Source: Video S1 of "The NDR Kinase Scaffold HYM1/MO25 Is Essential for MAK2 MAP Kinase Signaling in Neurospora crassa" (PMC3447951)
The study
The authors work with the filamentous fungus Neurospora crassa. They use protein interaction tests, kinase activity assays, deletion mutants and live imaging of tagged proteins to ask how the protein HYM1 relates to the NDR kinase COT1, which is involved in cell polarity, and to a MAP kinase module involved in cell-cell communication.

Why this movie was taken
It is part of the basic description of where COT1 is found in living hyphae. The cot-1 gene was modified at its own locus so that COT1 carries GFP at its C-terminus; the strain looks like wild type. Three panels show the same field: left, COT1-GFP (green); middle, the dye FM4-64 (red), which stains the plasma membrane and septa (cross-walls); right, the two merged. Images were taken every 15 s; the printed clock runs from 0 to about 7 min 15 s. Scale bar 10 µm.

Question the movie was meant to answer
Where is COT1-GFP in the hypha while a septum forms, and does its distribution change over time?

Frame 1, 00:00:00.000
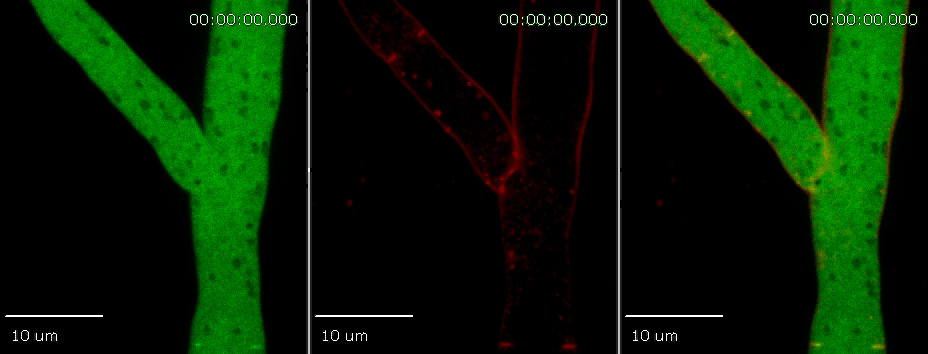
A Neurospora hypha is a tube of shared cytoplasm that extends at its tips, branches, and is partitioned by septa. In filamentous fungi a septum forms when an actomyosin ring assembles at the cortex and constricts while plasma membrane and new wall grow inward behind it, usually leaving a central pore through which cytoplasm still flows. COT1 is an NDR kinase needed for polar extension, and cot-1 mutants stop elongating and hyperbranch. The movie asks whether COT1 also visits the septum, and when.

Two septa are already growing inward. Near the bottom of the main hypha (about 8 µm wide), and across the side arm (about 5 µm wide), FM4-64 labels a pair of short bars at opposite walls, as expected of an optical slice through a membrane ring. The openings are roughly 5.4 and 2.8 µm. COT1-GFP brightens at the main hypha's bars, about a fifth above the cytosol, and more doubtfully at the arm's, so some kinase is probably on the ring already.

Most COT1-GFP is cytosolic, filling both hyphae and excluded from small round compartments, probably nuclei or vacuoles. It shows no general enrichment along the plasma membrane that FM4-64 outlines. Other FM4-64 puncta are probably endosomes carrying internalised dye. FM4-64 also lines the base of the side arm, which could be a septum or the abutting membranes of two hyphae.

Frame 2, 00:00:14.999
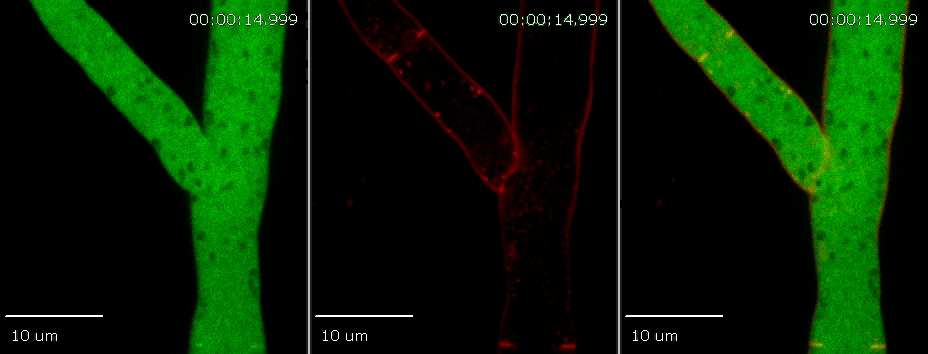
Both septa hold their places and keep growing. In the side arm most FM4-64 puncta have shifted within 15 s, as expected of mobile endosomes, while the pair of septal bars stays at opposite walls, directly across the hyphal axis, and lengthens slightly. The main hypha's opening also narrows by a few tenths of a micrometre.

COT1-GFP lies on the short membrane bars in both hyphae, clearer in the main one and close to the noise in the arm. Very little membrane has grown behind the edge yet, so a ring of kinase at the edge cannot be told from kinase spread along the new septum.

The cytoplasm around the septa is far from still: the COT1-excluded compartments have rearranged too much to match one by one, probably through cytoplasmic flow and motor-driven transport. Against that movement, the persistence of both membrane pairs suggests cortical anchoring.

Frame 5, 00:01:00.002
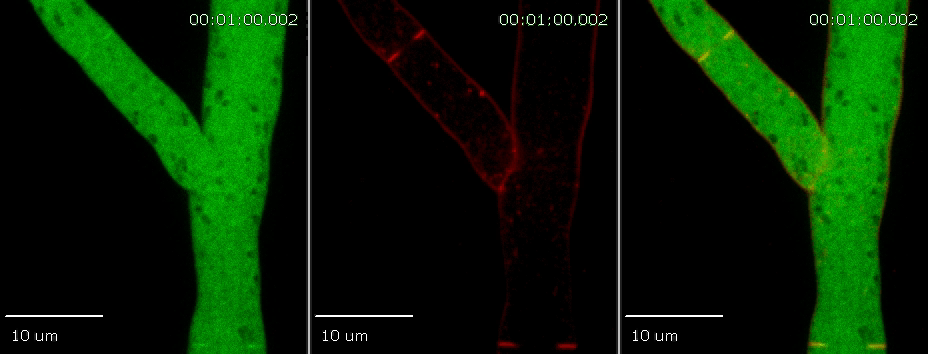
Both hyphae are drawing septal membrane inward at similar speed. Over these 45 s each opening narrows by about 0.6 µm, to about 2 µm in the arm and a little over 4 µm in the main hypha, as expected if a contractile ring pulls plasma membrane inward while new wall fills in behind it. Two other FM4-64 spots also linger at the arm's walls, but they neither lengthen nor face each other squarely, so staying at the cortex does not by itself mark a septum.

COT1-GFP remains overwhelmingly cytosolic, yet a faint pool sits on both septa, roughly 15–20% above the cytosol. It lies just behind the advancing membrane edge and not in the open centre, and it is weaker nearer the wall. A kinase riding with the constricting ring would look like this. In other work COT1 joins the ring only after constriction has started, about 40 s after the first membrane ingrowth (PMC3998894); that starting moment lies before this movie, so the order cannot be tested here.

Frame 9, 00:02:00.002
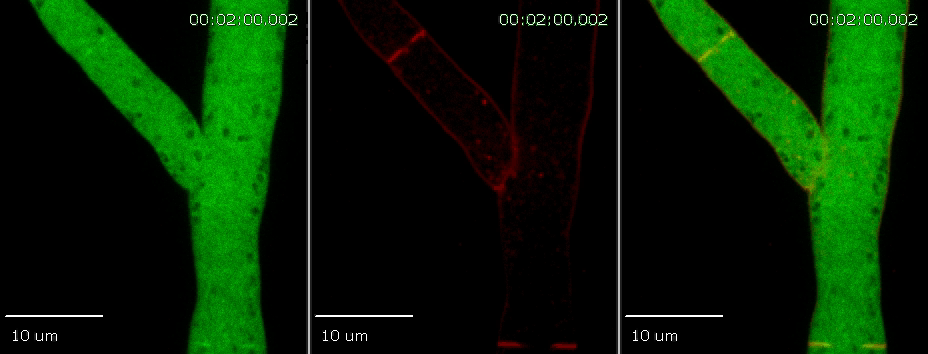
COT1 travels inward with the edge of each growing septum. In the arm two small COT1-GFP spots sit just behind the facing tips of the FM4-64 bars and approach each other as the bars lengthen. The older septum behind them, nearer the walls, keeps less kinase although it carries as much FM4-64 or more. The main hypha shows the same pattern more clearly, with its edges about 25% above the cytosol. In optical section this is a shrinking ring, and in other work the actomyosin ring stays at the advancing edge (PMC4011870), so COT1 probably rides with that machinery.

The side arm has nearly finished drawing its septal membrane across: its opening falls from roughly 2 µm to about 0.5–1 µm. The main hypha's opening falls to a little over 3 µm. Both narrow at about 1 µm per minute, and the narrower arm has less distance to cover.

Of the two lingering wall spots in the arm, one has disappeared and the other has come slightly away from the wall, supporting transient endosomes or membrane patches rather than another septum.

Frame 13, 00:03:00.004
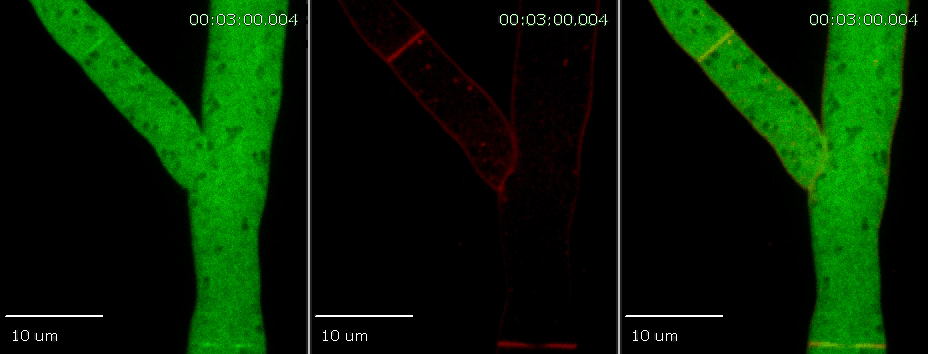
The side arm's septum now spans the hypha, and its COT1 ring has closed into a short central band. FM4-64 loses its central gap within about the first 30 s and then stays a continuous line, so constriction has ended or left a pore too small or too far out of plane to resolve. The two COT1-GFP spots converge as the gap closes and become one band over the middle of the septum, about 30% above the cytosol, while the outer septum stays near 10%. The arm's signal is therefore strongest at the end of ingrowth, where the pore should lie. That would suit a role in stopping constriction or shaping the pore, a function proposed for COT1 and its partners in other work (PMC3998894) but not tested here.

The main hypha's septum catches up: its opening shrinks from a little over 3 µm to about 2 µm, then largely fills in the last 15 s. That could be faster late constriction, or the small ring now fitting within the thickness of the optical slice. COT1 still marks its two advancing edges.

Most COT1 remains cytosolic, so only a small fraction is at the septa.

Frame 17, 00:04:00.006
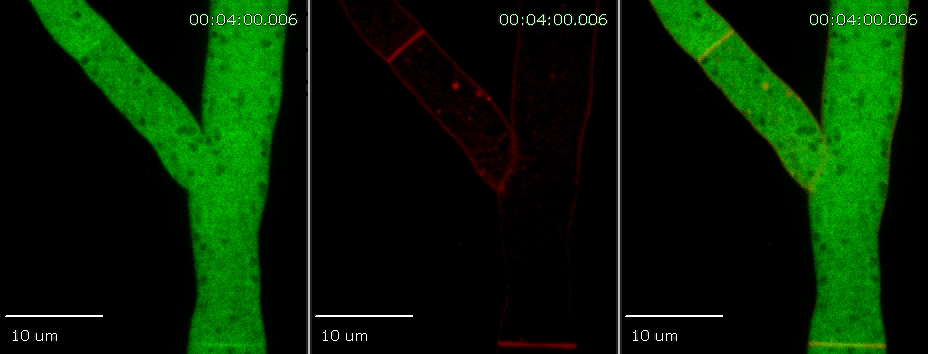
The main hypha has now finished drawing its septal membrane across, and COT1 gathers at its centre as it did in the arm. The last dim FM4-64 gap fills in over this minute, leaving a continuous line; any remaining pore is too small, or lies out of this plane. COT1-GFP converges from the two edges and reaches about 30% above the cytosol over the middle 2 µm, clearly more than in the outer septum. The arm's band is somewhat weaker than a minute ago but still central. Both septa thus pass through the same sequence, a moving ring and then a central accumulation.

A new difference appears across the arm's septum. Cytosolic COT1-GFP was equal on its two sides until about 3:00; by 4:00 it is about 20% brighter beyond the septum than in the segment on the branch-base side. The hypha has not changed width, so unequal thickness alone does not explain a step that was absent before closure. The septum is probably slowing exchange of cytosolic kinase. COT1-excluded compartments keep rearranging on both sides of the branch base, so the cytoplasm there remains active, but none can be followed across the septum.

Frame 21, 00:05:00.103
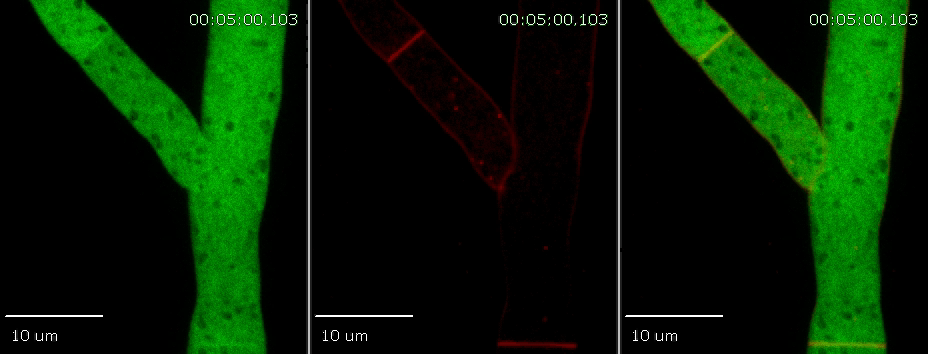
Both hyphae have passed from building septa to holding them: each FM4-64 line stays continuous, with no further ingrowth, which strengthens the reading that constriction is over. Wall thickening and pore maturation may continue, but this dye would not show them. COT1 partly leaves the main septum, its central signal falling from about 30% to about 15% above the cytosol. The arm keeps a weak central patch near 20%, superimposed on the cytosolic step, while its outer septum shows little. In other work the actomyosin proteins disappear once a septum is complete (PMC4011870), whereas COT1 labels the mature pore (PMC3998894), so a reduced central pool is what would be expected.

The COT1 step across the arm's septum lasts the whole minute and reaches nearly 30%, so it is not flicker. A similar, weaker boundary lies at the arm's base, where the cytoplasm on the arm side has dimmer COT1 and more internal FM4-64 than the main hypha. This favours a real membrane barrier there, although it does not distinguish a septum from abutting hyphae. Within the arm segment, the COT1-excluded compartments keep rearranging and the largest FM4-64 punctum leaves the plane within 15 s, so its cytoplasm remains active.

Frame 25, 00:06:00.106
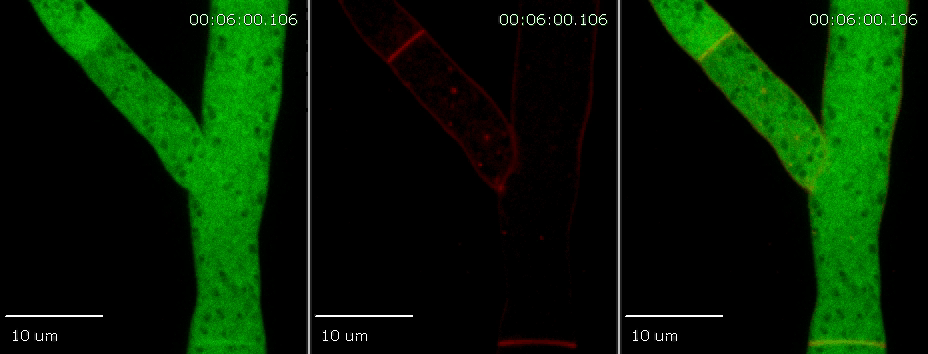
The two finished septa now act as stable boundaries, and the arm segment between its septum and its base is increasingly distinct. The COT1-GFP step across the arm's septum persists in every frame and grows to roughly 40% by the end. Compared with the time before closure, the segment has lost signal while the cytoplasm beyond the septum has gained some, so bleaching of a closed segment cannot be the whole story. Two poorly connected compartments could drift apart in this way, which would suit a plugged or very narrow pore.

COT1 does not build up again. A weak signal stays over the middle of the main septum, and a patch close to the noise stays over the middle of the arm's. The septal membrane stays continuous in both hyphae. The main one, almost flat a minute ago, ends bowed toward the branch by about 0.25 µm, perhaps from a small pressure difference across it.

FM4-64 puncta and COT1-excluded compartments keep rearranging inside the arm segment, so it remains active. More excluded compartments also lie in the main hypha near its septum, perhaps through local flow.

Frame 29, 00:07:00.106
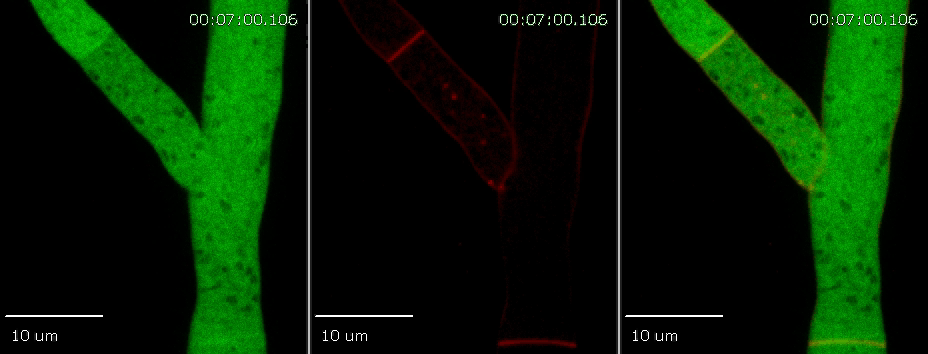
The arm segment is holding as a separate compartment. The COT1-GFP steps at the arm's septum and base persist without growing further, so the two cytoplasms may be near a balance of loss and exchange.

Organelles in the segment move a little less than those in the main hypha. One COT1-excluded compartment beside its wall shifts only slightly over the last 45 s, and a pair of FM4-64 puncta, one missing for a single frame, stays in the same mid-segment region, while the main hypha's excluded compartments change too much to match. The segment was already somewhat less mobile before its septum closed, so this contrast does not show that the new pore is plugged; the barrier at the arm's base may shelter it from flow in the main hypha.

Both septal membranes stay continuous. A small COT1 pool remains over the middle of the arm's septum, around 20% above the cytosol on average, and a fainter one over the main septum, barely above noise in single frames.

One excluded compartment above the main septum is now thin and elongated, probably a tubular vacuole, although a stretched nucleus is possible.

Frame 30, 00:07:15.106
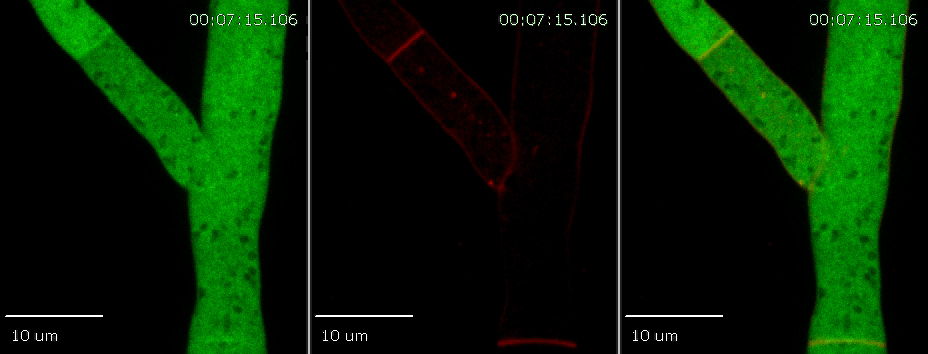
Both septa hold as finished cross-walls, and COT1 remains a mainly cytosolic kinase with a small pool at each one. The FM4-64 lines are continuous, the main one still bowed toward the branch. COT1-GFP is faintly enriched over the middle of both septa, where the pores should lie, and not along their outer parts; in the arm this patch sits on the persistent cytosolic step. The movie therefore supports a COT1 ring that moves inward with each septum, gathers at the centre as it closes, then weakens without fully leaving. It cannot say what the kinase does there.

The cytoplasm keeps rearranging. The thin excluded compartment above the main septum is gone within 15 s, as a mobile tubular vacuole could be, though leaving the plane explains it equally well. A faint FM4-64 streak appears in the main hypha beside the arm's base, probably an endosome entering the plane; nothing shows it crossing. In the arm, one FM4-64 punctum of the pair stays, but excluded compartments near the base have shifted noticeably, so the segment is still active.

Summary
Septation partitions the shared cytoplasm of these hyphae. FM4-64 reports membrane ingrowth; the actomyosin ring known to drive it in other work is unlabelled here. Both septa are already growing inward at 0:00, with openings of roughly 2.8 µm in the 5 µm arm and 5.4 µm in the 8 µm main hypha. Both narrow at about 1 µm per minute. The arm's septum looks continuous by about 2:30 and the main one by 3:15–4:00. Both persist to 7:15, although any small or out-of-plane pore would be missed.

COT1-GFP stays overwhelmingly cytosolic, but a small pool marks each septum. It sits just behind the advancing membrane edge, moves inward with it as a shrinking ring, and merges into a central band as the septum closes, peaking about 30% above the cytosol near 3:00 in the arm and 4:00 in the main hypha. It then weakens, leaving a faint central patch. After the arm's septum closes, cytosolic COT1 becomes dimmer on its branch-base side, suggesting restricted exchange. Excluded compartments and FM4-64 puncta keep rearranging, so the cytoplasm remains active.

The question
The movie answers this well for location, less well for timing. While septa form, most COT1-GFP is cytosolic and a small fraction forms a ring at the leading edge of the ingrowing membrane, about 15–25% above the cytosol, with little in the open centre and less in the septum left behind. Its distribution does change: the ring constricts with the septum, then becomes a central accumulation where the pore should lie. The FM4-64 signal does not show this edge pattern, and bright FM4-64 puncta give almost no COT1 signal, so bleed-through does not explain it. Published work agrees: COT1 joins after constriction starts and labels the mature pore (PMC3998894). The start of recruitment lies before this movie, the pore is not resolved, and late signal is near the noise in single frames. HYM1-GFP and MAK2-GFP, in the study's other movies, show the same ring and central accumulation at higher contrast. COT1's function there is untested.

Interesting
First, the COT1-GFP step appears only after the arm's septum closes, about 3:15–3:30, and reaches roughly 30–40%. The hypha's width does not change, and the far side gains signal while the segment loses it, so neither fixed thickness nor bleaching alone explains it. I am fairly confident in restricted exchange. Photoactivating a cytosolic protein on one side, with z-stacks, would test this and show whether the arm's base is a septum or abutting hyphae.

Second, the arm's septum closes first, yet both openings shrink at about 1 µm per minute. Closure time may therefore depend mainly on hyphal width. Confidence is low with two septa and different starting stages; imaging labelled myosin or formin across many widths would test it.

Third, the main septum is nearly straight at 4:00 but bows toward the branch after 5:00, by about 0.25 µm at 6:00 and 0.3 µm at 7:15. A pressure difference across a flexible, poorly permeable septum could do this. The bow is visible, but its cause is a guess; puncturing one compartment or applying osmotic shock should change the curvature.

